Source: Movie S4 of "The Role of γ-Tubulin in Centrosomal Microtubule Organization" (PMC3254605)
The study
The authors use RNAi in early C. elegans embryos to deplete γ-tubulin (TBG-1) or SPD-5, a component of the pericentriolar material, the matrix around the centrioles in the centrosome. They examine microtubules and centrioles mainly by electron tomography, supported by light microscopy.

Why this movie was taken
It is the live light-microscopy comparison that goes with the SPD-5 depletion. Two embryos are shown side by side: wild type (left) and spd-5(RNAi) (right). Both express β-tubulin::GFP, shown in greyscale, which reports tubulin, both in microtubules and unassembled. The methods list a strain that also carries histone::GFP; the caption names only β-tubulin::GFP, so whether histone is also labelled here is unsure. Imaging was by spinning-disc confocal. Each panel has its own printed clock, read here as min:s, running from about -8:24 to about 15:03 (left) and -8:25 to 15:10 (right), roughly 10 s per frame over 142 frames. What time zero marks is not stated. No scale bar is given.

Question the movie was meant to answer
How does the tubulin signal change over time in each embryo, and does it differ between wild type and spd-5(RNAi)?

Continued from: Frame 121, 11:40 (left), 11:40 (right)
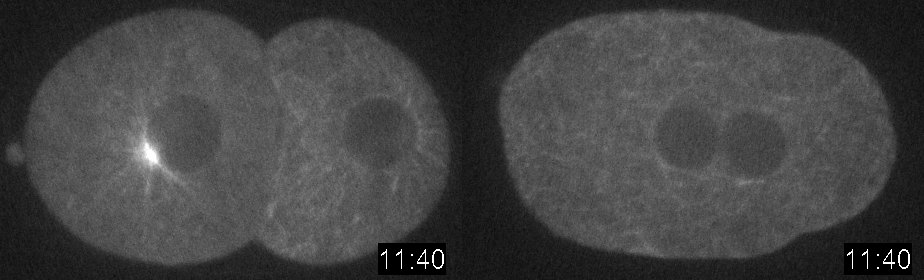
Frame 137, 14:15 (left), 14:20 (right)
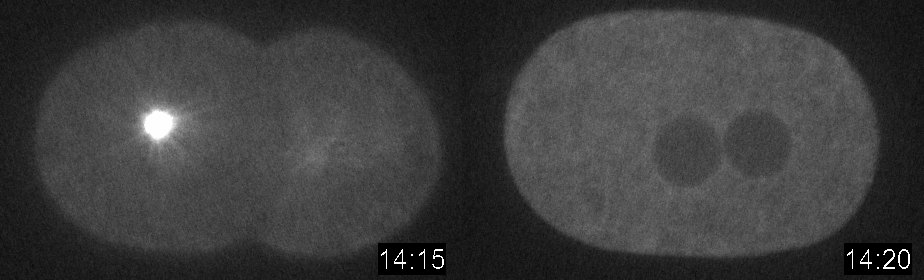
The wild-type embryo prepares its second mitosis as both cells separate and mature their centrosomes. P1's focus reappears beside its nucleus by 12:10. By 13:00 two asters flank that nucleus, becoming compact and far brighter by 13:25, probably through SPD-5-dependent matrix assembly and γ-tubulin recruitment. P1's nucleus–centrosome complex also rotates: the line joining its asters swings from roughly 30° off the embryo's long axis at about 13:15 to about 14° at 13:55. In other work, cortical dynein pulling on astral microtubules drives this rotation. AB's focus gains a visible partner by 13:00, the pair lying transverse. Its single huge, bright aster at 14:15 reflects maturation seen after a focal change, which hides both nuclei and prevents judging envelope breakdown.

In spd-5(RNAi), the remaining indentations smooth out, completing failed cytokinesis. The nuclei stay separate and dark, so their envelopes have not yet become permeable. A tiny tubulin focus appears between them at 12:20 and recurs until about 14:00, shifting beneath the anterior nucleus and vanishing for a frame or two at a time, probably as it leaves focus. It may mark centrioles with residual nucleation, but never grows into an aster. Cytoplasmic filaments fade much as before the first mitosis, favouring a cell-cycle change.

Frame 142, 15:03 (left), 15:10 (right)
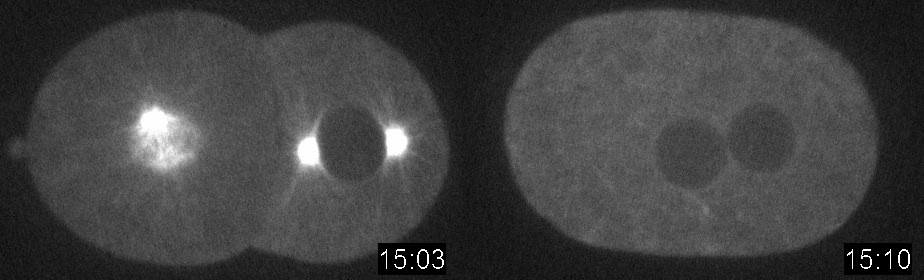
The wild-type AB cell has entered mitosis ahead of P1. Beside AB's bright pole, a diffuse glow at 14:35–14:45 becomes a nucleus-sized mesh of microtubules by 14:54–15:03, with no dark nucleus left, so its envelope is now probably permeable and a spindle is assembling. The second pole is not resolved and may lie at another depth. P1 still has a sharply bounded nucleus that excludes tubulin, flanked by two strong asters, so it is in late prophase. In other work, PAR polarity sets this delay through unequal PLK-1 [PMC7859328] and checkpoint activity. Much of P1's brightening comes from refocusing. Its centrosome axis stays about 7–8° from the long axis from 14:35 onward, so the rotation is nearly finished and sets up division along that axis.

In spd-5(RNAi), both nuclei stay abutting and dark, so mitotic envelope breakdown has not begun. A short filament with a bright tip appears nearby at 15:10, perhaps the suspected centriolar focus or a free bundle. No aster forms.

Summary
In wild type, SPD-5-dependent centrosomes probably concentrate microtubule nucleation. A sperm aster grows by -05:50; its microtubules probably draw in the maternal pronucleus, then centre and rotate the nucleus–centrosome complex by about -00:29. Around 00:00 the nuclear envelopes become permeable and tubulin enters. A bipolar spindle forms by 01:30, anaphase begins at about 02:10–02:20, and the spindle rocks until about 03:30, probably through cortical dynein pulling on astral microtubules. A furrow starts at about 03:40, and a boundary separates two cells by about 08:40. New asters mature by about 13:25, P1's axis rotates toward the long axis, and AB probably enters mitosis before P1, by 14:54.

In spd-5(RNAi), the maternal pronucleus at first moves as far as in wild type but never accelerates, so the pronuclei stay apart. No strong asters form, yet tubulin enters the nuclear spaces almost on schedule. Microtubules gather around each probable chromatin mass by 01:30, but neither cluster becomes bipolar. The clusters approach, nuclei reform by about 07:09, and a misplaced furrow regresses from about 08:10, leaving two nuclei in one cytoplasm.

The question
The movie answers this clearly for these two embryos. In wild type, tubulin condenses into bright asters (-00:29), then a bipolar spindle with long rays (02:50). Centrosomal signal disperses unequally at mitotic exit (05:50), then rebuilds before second mitosis (15:03). In spd-5(RNAi), scattered filaments show assembly continues, but aster formation fails (-00:29). Tubulin later forms two compact chromatin-associated clusters (02:49), which fragment (05:50) and disappear, leaving dark nuclei without asters (15:10). A tiny focus beside them from 12:20 to about 14:00 is the only hint of residual centrosomal nucleation.

The movie only partly addresses mechanism: it does not show centrioles, γ-tubulin or residual SPD-5, and one embryo per condition in changing focal planes limits intensity comparisons.

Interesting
1. Tubulin overfills the nuclear spaces near 00:00 without asters. I am confident of the enrichment, not the mechanism. Earlier C. elegans work reported that soluble tubulin concentrates there and that Ran depletion affects this; slow recovery of some tubulin after bleaching in nocodazole suggested binding, while later oocyte work favours exclusion of organelles behind ER sheets [PMC11042349]. Repeating this in spd-5(RNAi) with an inert tracer of tubulin's size would show whether binding is needed when centrosomes are absent.

2. The unfocused clusters approach, from about 02:00 through 05:50, with faint filaments between them. Motors on overlapping microtubules might pull them together, but cytoplasmic flow could contribute. The approach is clear; the cause is a guess. Tracking yolk granules, laser-cutting the filaments and testing motor depletions would discriminate.

3. In spd-5(RNAi), the deep early pseudocleavage furrow is missing (-08:25), yet by 05:50 a lopsided furrow forms, its deeper side posterior to both clusters and its shallower side close to the posterior one, then regresses. Reduced polarization might explain the first, and contractility without a central spindle the second. I am moderately sure of the pattern, given one embryo and possible staging differences. Imaging PAR-2, myosin and a central-spindle marker across many embryos would test it.

